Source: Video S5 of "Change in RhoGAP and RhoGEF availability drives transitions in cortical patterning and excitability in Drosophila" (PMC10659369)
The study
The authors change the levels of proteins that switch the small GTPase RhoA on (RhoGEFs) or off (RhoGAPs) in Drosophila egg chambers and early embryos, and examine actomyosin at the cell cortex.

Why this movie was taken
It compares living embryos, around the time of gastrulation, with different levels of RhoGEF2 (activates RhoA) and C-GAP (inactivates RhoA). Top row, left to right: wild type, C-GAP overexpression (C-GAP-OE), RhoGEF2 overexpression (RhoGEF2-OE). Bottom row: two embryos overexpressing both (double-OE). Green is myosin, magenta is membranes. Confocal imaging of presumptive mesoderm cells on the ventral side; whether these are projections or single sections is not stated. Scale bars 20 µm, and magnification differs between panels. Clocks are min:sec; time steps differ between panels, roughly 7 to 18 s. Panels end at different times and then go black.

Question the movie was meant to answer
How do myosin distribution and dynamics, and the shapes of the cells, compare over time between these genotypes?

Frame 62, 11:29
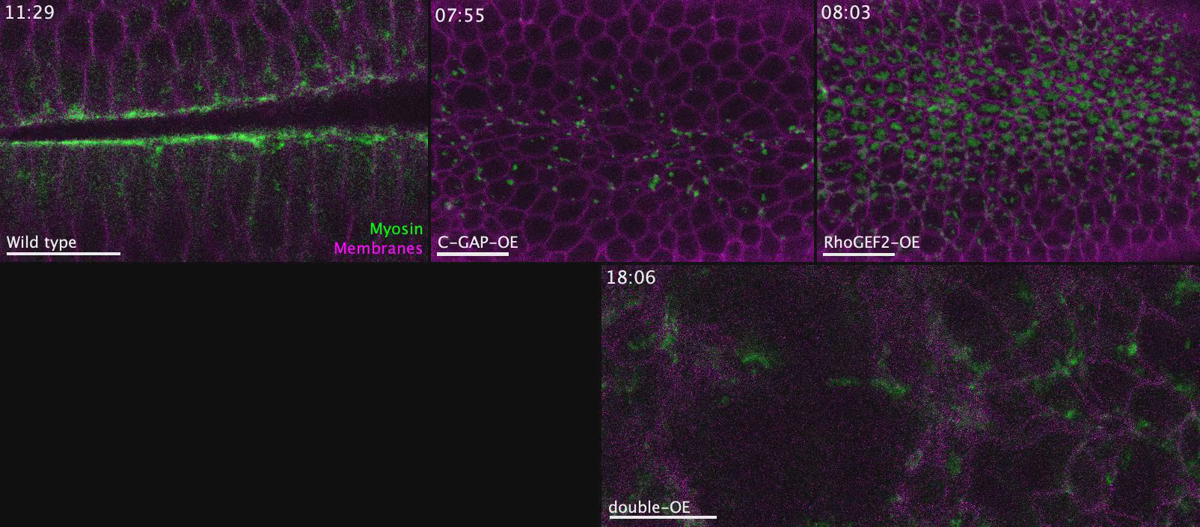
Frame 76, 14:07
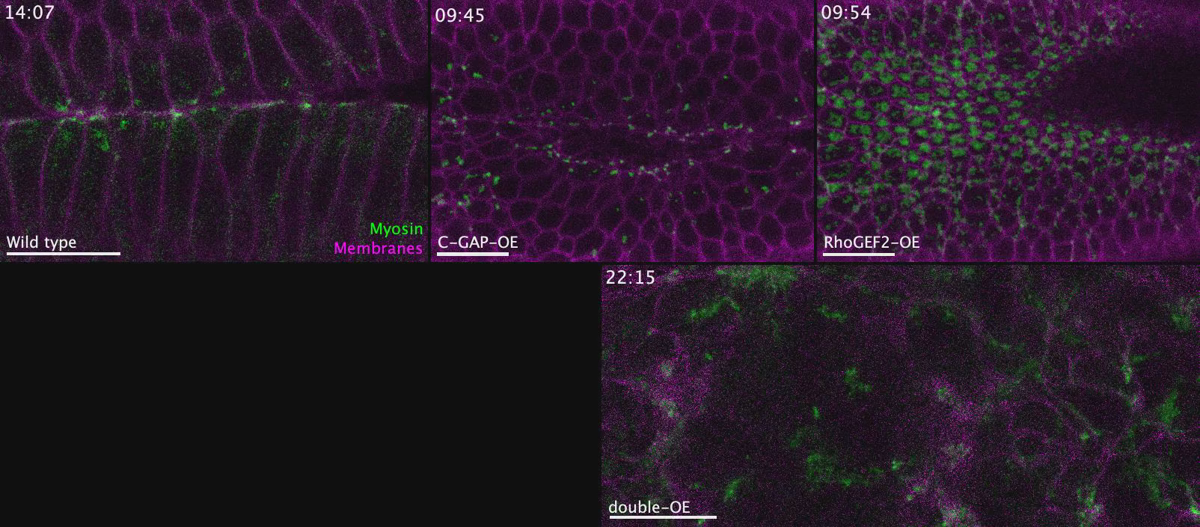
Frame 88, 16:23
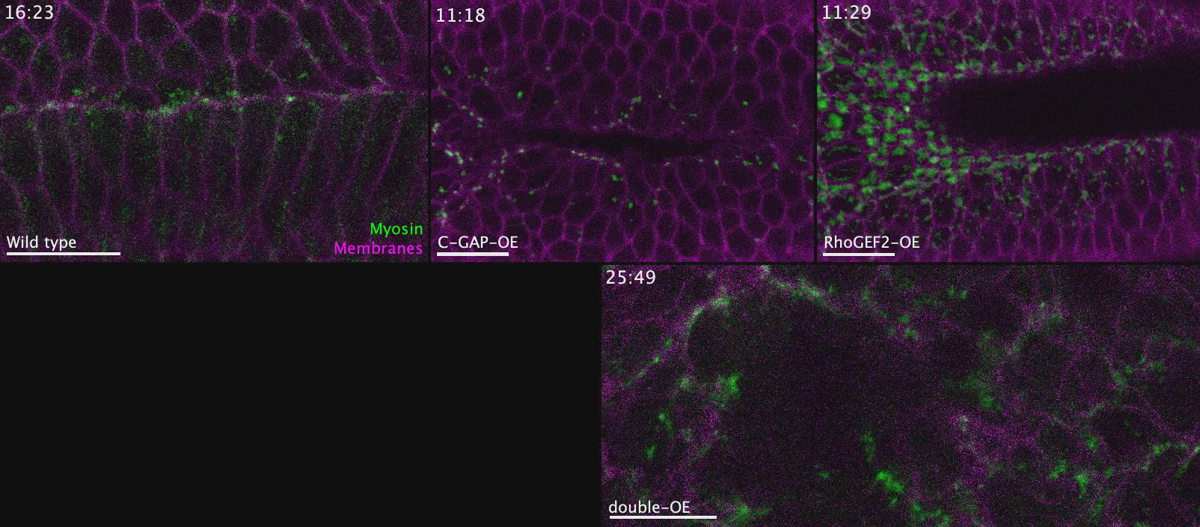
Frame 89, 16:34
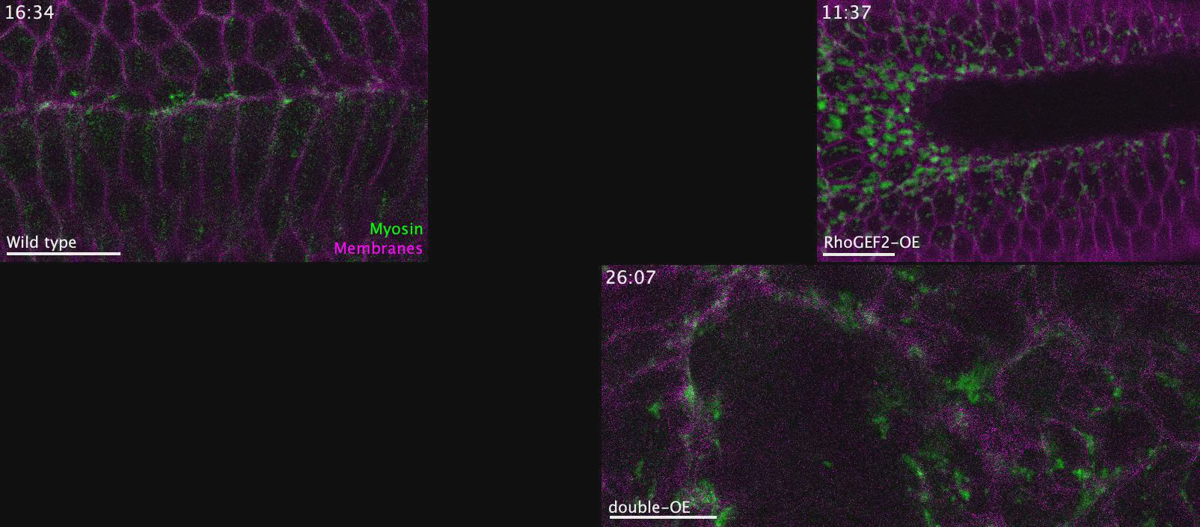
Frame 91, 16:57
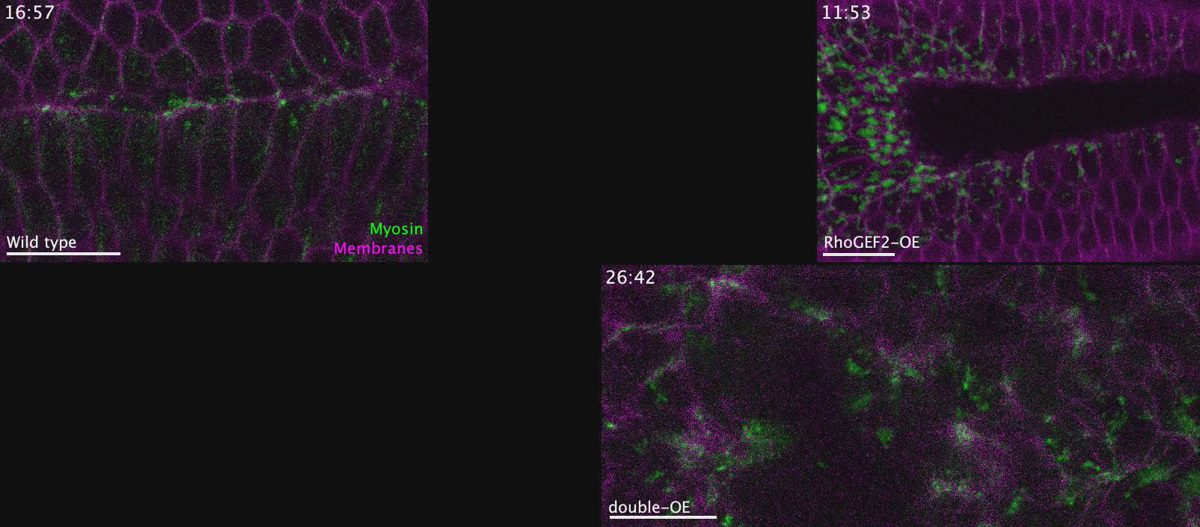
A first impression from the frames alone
Myosin bands repeatedly set out from one margin and cross cortex that has no visible cell boundaries. Myosin bands start near the same lobe around 20:46 and 24:00, with another apparently starting at 26:42. They open into a ring or front and move toward the upper margin at roughly 0.2 µm per second, at intervals of about 2.5 to 3.5 minutes. Wild-type mesoderm instead pulses within single apices and holds its networks. A fixed source, repetition and an expanding ring are expected of an excitable cortex, and in frog oocytes adding a Rho activator and inactivator together produces waves (PMC9206115). RhoA as the driver is an inference, because only myosin is imaged. Three events give only a rough period.

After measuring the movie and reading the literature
Myosin waves keep re-crossing a torn embryo cortex
In one fly embryo with too much of both a RhoA activator and a RhoA inhibitor, myosin bands crossed a patch without visible cell outlines five times in about eleven minutes, and in one of the four gaps between them a trailing arm of the previous wave can be followed along the edge of the patch into the next start.

Limits first. This is one embryo, sampled every 17.8 s, with myosin and membrane only. RhoA, refractoriness, collisions and depth were not testable, and re-entry survives my controls in only one of four gaps between waves.

When fly embryos carry too much RhoGEF2 and C-GAP, mesoderm cells swap pulses for travelling myosin waves and may tear apart. The first reader noticed bands repeatedly leaving one lobe and crossing a patch without cell outlines. The bands are real. At eight of eight patches on their path myosin rises and falls while the membrane signal stays flat, and membranes generally move several-fold more slowly, so a fold or focus drift is unlikely. Three of five waves could be timed, at 0.17-0.25 µm/s. Five starts occur about 2.2-3.2 min apart; the upper region has a 3.0 min autocorrelation peak, but recurrence at the lobe tip is weak. Long-travelling tracks number 22 of 63 and 12 of 80 in the two double-OE embryos, 0 of 60 and 0 of 93 in the single overexpressions, and 3 of 18 in furrowing wild type.

The 'fixed source' is not supported. Starts drift about 16 µm, one lies off the margin, and other fronts begin in the lower half or enter from below. I asked instead whether each wave restarts from the tail of the last. A first path test favoured this for several links. Stricter controls did not: only the link from the frame-62 wave's lower arm to the frame-71 start beats reversed and mirrored sequences, other endpoints, other starting blobs and time shifts. The other three fail at least one. The streak before the last wave also runs the opposite way. Independent restarts after a refractory time are therefore the leading account of the rhythm as a whole, with one likely re-entry.

The wider reading, an excitable cortex, is well supported but is the paper's own. It reports travelling and repeating fronts, annihilation, spirals, and RhoA leading myosin; intact-cell waves of about 0.2 µm/s; and this panel as waves in cells beginning to rip apart. Its Figure 6 even draws a wave circulating around the edge of a double-OE cell. Video S6 shows a hooked tip returning about every 4.6 min. Frog oocytes with a GEF-GAP pair make spirals, and Dictyostelium membrane edges guide and pin PIP3 waves.

What remains is descriptive: the start sites, interval and one traced return in this embryo. Interest is low. Fast volumes with a RhoA sensor would separate re-entry from local restart.

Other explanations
Independent spontaneous ignitions with a shared refractory time: starts occur at several sites (frames 54, 63, 83) and 3 of 4 links fail path controls; against, the traced approach before frame 71. About 0.4, now the leading account of the rhythm overall. 
Pacemaker carried by the lobe: start drift resembles lobe drift and starts cluster on the left; against, starts elsewhere, one start off the margin, and only weak recurrence at the lobe tip. About 0.2. 
Waves arriving from outside the field or from lateral membrane: some enter from below (frame 72); depth unknown. About 0.15. 
Tissue or fold moving through focus: against, flat membrane signal and slower membrane motion. About 0.04. 
Noise or compression: against, signal size and area. <0.01.

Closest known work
PMC10659369 (source, opened): the nearest. Same genotype, repeating, travelling and spiral waves, excitability, and a drawn circulating wave (Fig 6). Left over: the start sites and about 3 min interval in this one embryo, and the single traced return along a margin. 
PMC9206115 (opened, passages): Ect2 plus RGA-3/4 in frog oocytes gives waves with multiple spiral cores; other proteins, no tissue margin. 
PMC8479871 (opened, passages): in Dictyostelium the contact perimeter guides PIP3 waves and pins spiral centres, with reversals of rotation; other signal, actin-inhibited cells. 
PMC8484676 (opened, passages): starfish and model Rho wave domains, spirals in the excitable regime. 
PMC4905281 (search abstract only): Rho/F-actin excitable waves.

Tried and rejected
Fold/focus: disfavoured by flat membrane signal at 8 of 8 patches. Single fixed source: rejected. Stable rotor of one sense: not shown by angular kymographs around four centres; the streak before frame 91 runs opposite to that before 71. Re-entry as the general rule: my first path test favoured three links, but stricter endpoint, starting-blob, reversal and mirror controls left 1 of 4, so I withdraw the wider claim. Automatic births depend on threshold. First- and last-wave speed fits not relied on. Searches found no direct match for margin-guided Rho waves in fly embryos; limited search.

